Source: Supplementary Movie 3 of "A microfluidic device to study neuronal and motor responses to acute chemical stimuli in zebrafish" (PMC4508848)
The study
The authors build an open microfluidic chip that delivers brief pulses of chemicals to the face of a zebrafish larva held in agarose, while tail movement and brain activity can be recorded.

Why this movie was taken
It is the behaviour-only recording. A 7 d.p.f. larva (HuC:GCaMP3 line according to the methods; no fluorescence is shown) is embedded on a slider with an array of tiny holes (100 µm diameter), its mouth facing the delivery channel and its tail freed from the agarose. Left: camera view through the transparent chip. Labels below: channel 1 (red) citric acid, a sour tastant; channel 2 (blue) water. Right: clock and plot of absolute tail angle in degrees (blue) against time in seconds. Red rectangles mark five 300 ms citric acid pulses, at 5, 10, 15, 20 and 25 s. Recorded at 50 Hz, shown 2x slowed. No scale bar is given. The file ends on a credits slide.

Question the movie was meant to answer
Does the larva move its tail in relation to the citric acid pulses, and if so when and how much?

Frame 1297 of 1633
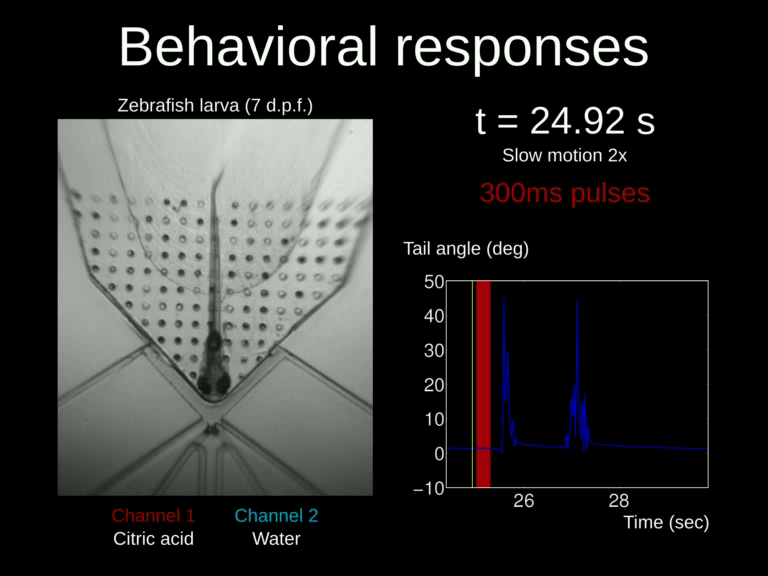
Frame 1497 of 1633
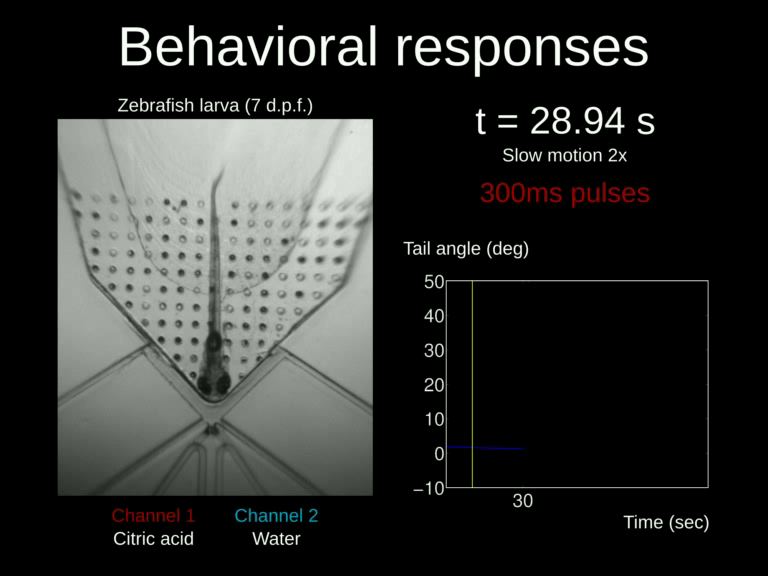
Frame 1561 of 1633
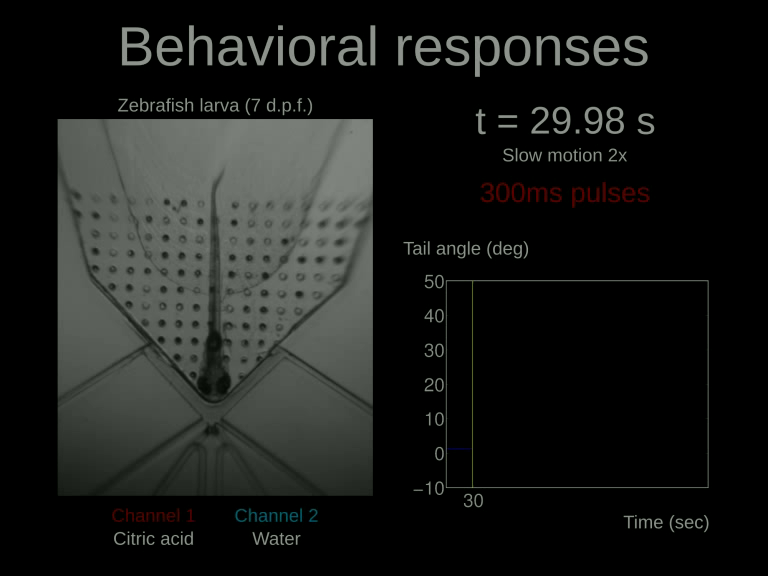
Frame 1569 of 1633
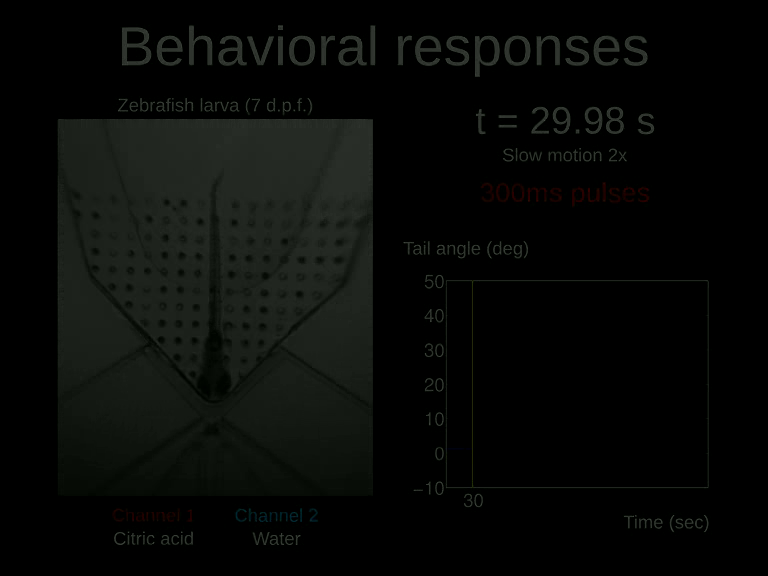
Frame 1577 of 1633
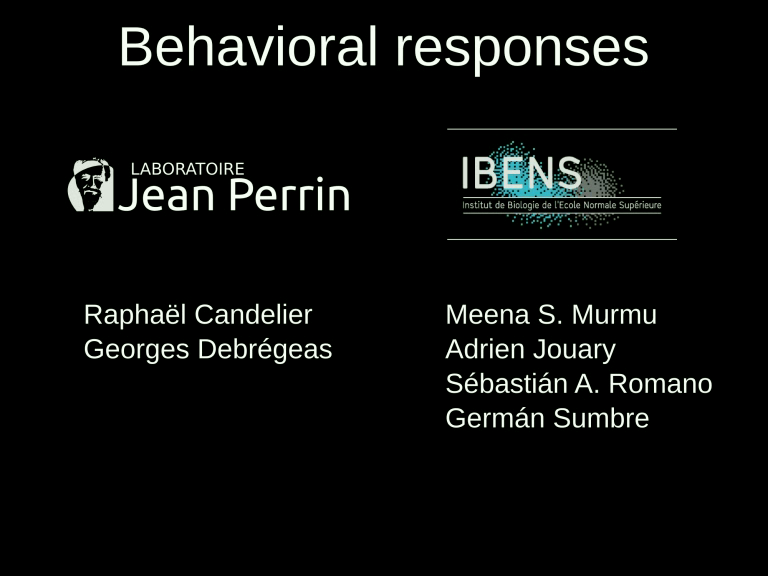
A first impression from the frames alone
Delayed second bouts follow only two of five pulses, with closely matching timing. Seen: with no new pulse, a bout of about 10° starts near 17.0 s and one of about 44° near 26.9 s. Each begins about 1.6-1.7 s after acid offset and about 1.25-1.35 s after the start of the preceding acid bout. Pulses 1, 2 and 4 have none. The 44° case shows that an acid-sized bend needs no concurrent stimulus. Established: larvae normally swim in discrete bouts separated by about a second. Inference: the acid may switch on a short swimming state whose second bout is timed by the intrinsic bout rhythm rather than by the acid. Two cases cannot exclude chance or residual acid.

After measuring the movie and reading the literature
Larva sometimes flicks its tail again after acid
After two of five brief acid pulses the fish larva made a second tail movement a little over a second after its first response, but two events cannot show a timed rhythm, and the paper already counts repeated flicks after acid.

A second bout follows 2 of 5 acid pulses in one larva. That part is real; the claim that an intrinsic rhythm times it is not supported. The tests needed, a water control and many well-spaced pulses, cannot be run on this file, and the tests that could be run came out against or undecided.

The larva answered all five pulses with bends of 34-44°. Extra bouts began at 16.98 s (9.6°) and 26.87 s (43.9°), in the plotted trace and independently in tail pixels. They came 1.24 and 1.33 s after the first bout and 1.68 and 1.57 s after acid offset, so the movie cannot tell which event sets the time. The large one bends to the same side as the acid responses but builds over 0.25 s instead of 0.03-0.13 s.

Measurements against an acid effect come from this movie itself. There were 4 bouts in the 5 s before any pulse and only 2 clear ones in 20.2 s between responses and next pulses. Both lie in the half nearer the pulse, but chance gives that with p=0.26. Pre-pulse intervals of 0.74-1.49 s bracket the delays, as do the usual pauses of free larvae, 1-2 s.

Measurements against a preferred delay come from elsewhere. In Movie 4, 0 of 6 neighbouring-peak gaps are near 1.3 s; they are 0.30-0.78 s, and in only 3 of 6 does the tail fall to 5° or less between peaks, so some are beats of one bout. The paper's example traces show gaps near 0.3, 0.6, 1.3 and 1.6-1.9 s. Two delays as close as these arise in 6-33% of simple simulations.

The milder reading, that acid makes further movement likelier for a few seconds, rests on other recordings. In Movie 4, 11 of 11 peaks lie within 4 s of a pulse and none in the other 90 s. Figure 4 reports about two flicks within 3 s, pooled from 11 larvae, though beats were counted by eye. The mechanism is untested: one late Movie 4 flick came while averaged vagal activity was falling. The acid jet clears within about 0.2 s, but acid in the mouth was not measured.

The source caption, Figure 4c and Supp Fig 4c already contain repeated and spontaneous flicks. Only the match of two delays is unreported. I put variable after-activity at 60%, unrelated spontaneous bouts at 30%, and a preferred delay at 6%.

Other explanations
1. Unrelated spontaneous bouts, about 30%. FOR: the Movie 3 caption says spontaneous bursts sporadically occur; pre-pulse intervals bracket 1.24-1.33 s; the rate after responses is below the pre-pulse rate; Figure 4a shows large movements far from pulses. AGAINST: 4 of 4 pre-pulse bouts are under 5°, and one second bout is 44°; but 5 s is a short baseline.
2. A second bout timed by an intrinsic rhythm with a preferred delay (the reader's idea), about 6%. FOR: 2 of 2 delays here, and one Supp Fig 4c trace at about 1.3 s (read by eye against the scale bar). AGAINST: the other Supp Fig 4c gaps are about 0.3, 0.6 and 1.6-1.9 s; Movie 4 gives 0 of 6 near 1.3 s.
3. Residual acid as sole cause, about 3%. FOR: acid held in the mouth was not measured. AGAINST: Figure 2c shows the jet near zero by 200 ms after offset; 3 of 5 pulses gave no second bout.
4. Tracking or display artefact, under 1%. AGAINST: pixel motion agrees with the plot.

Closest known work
Nearest: PMC4508848 (the source, opened). Same preparation and stimulus; counts repeated flips and shows examples. Left as new: only that two delays match to about 0.1 s, in one larva.
PMC7729299 (passages opened): semi-restrained zebrafish larvae swim and flick more after a 30 s AITC exposure and washout. Same: movement outlasting an aversive chemical. Differs: other chemical, long exposure, minutes rather than seconds.
PMC6989119 (passages opened): free-swimming bouts separated by 1-2 s, which covers 1.24-1.33 s. Differs: no chemical, unrestrained.
PMC8456632 (passages opened): mean interbout interval 1-1.4 s with temperature. Differs likewise.
PMC5282529 (passages opened): head-embedded larvae under noxious heat; trials with an escape in the preceding second are excluded as high motor activity. Differs: heat, no second-bout timing.
PMC9840631 (passages opened): cadaverine delivery with tail-flip recording; no second-bout timing in the passages read.
PMC4671064 (abstract opening only): brainstem taste coding in juvenile zebrafish.

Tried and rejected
- Tracking artefact: rejected, pixel motion agrees.
- Preferred delay: not found in Movie 4 or across Supp Fig 4c.
- Choosing an anchor (first bout, acid onset or offset): the two cases agree equally well on all.
- Rise in bout rate within Movie 3: not shown (2 in 20.2 s against 4 in 5 s; early versus late half p=0.26). My first draft gave about 22 s; 20.2 s is the measured exposure.
- Second vagal rise with the late Movie 4 flick at 81.48 s: none; the averaged signal was falling, from 1.17 near 80.0 s to 0.45 near 81.5 s and 0.31 near 82 s. One event, slow imaging (1.95 Hz).
- A very low motion threshold picked up compression flicker, so it was not used. One script ran out of memory.

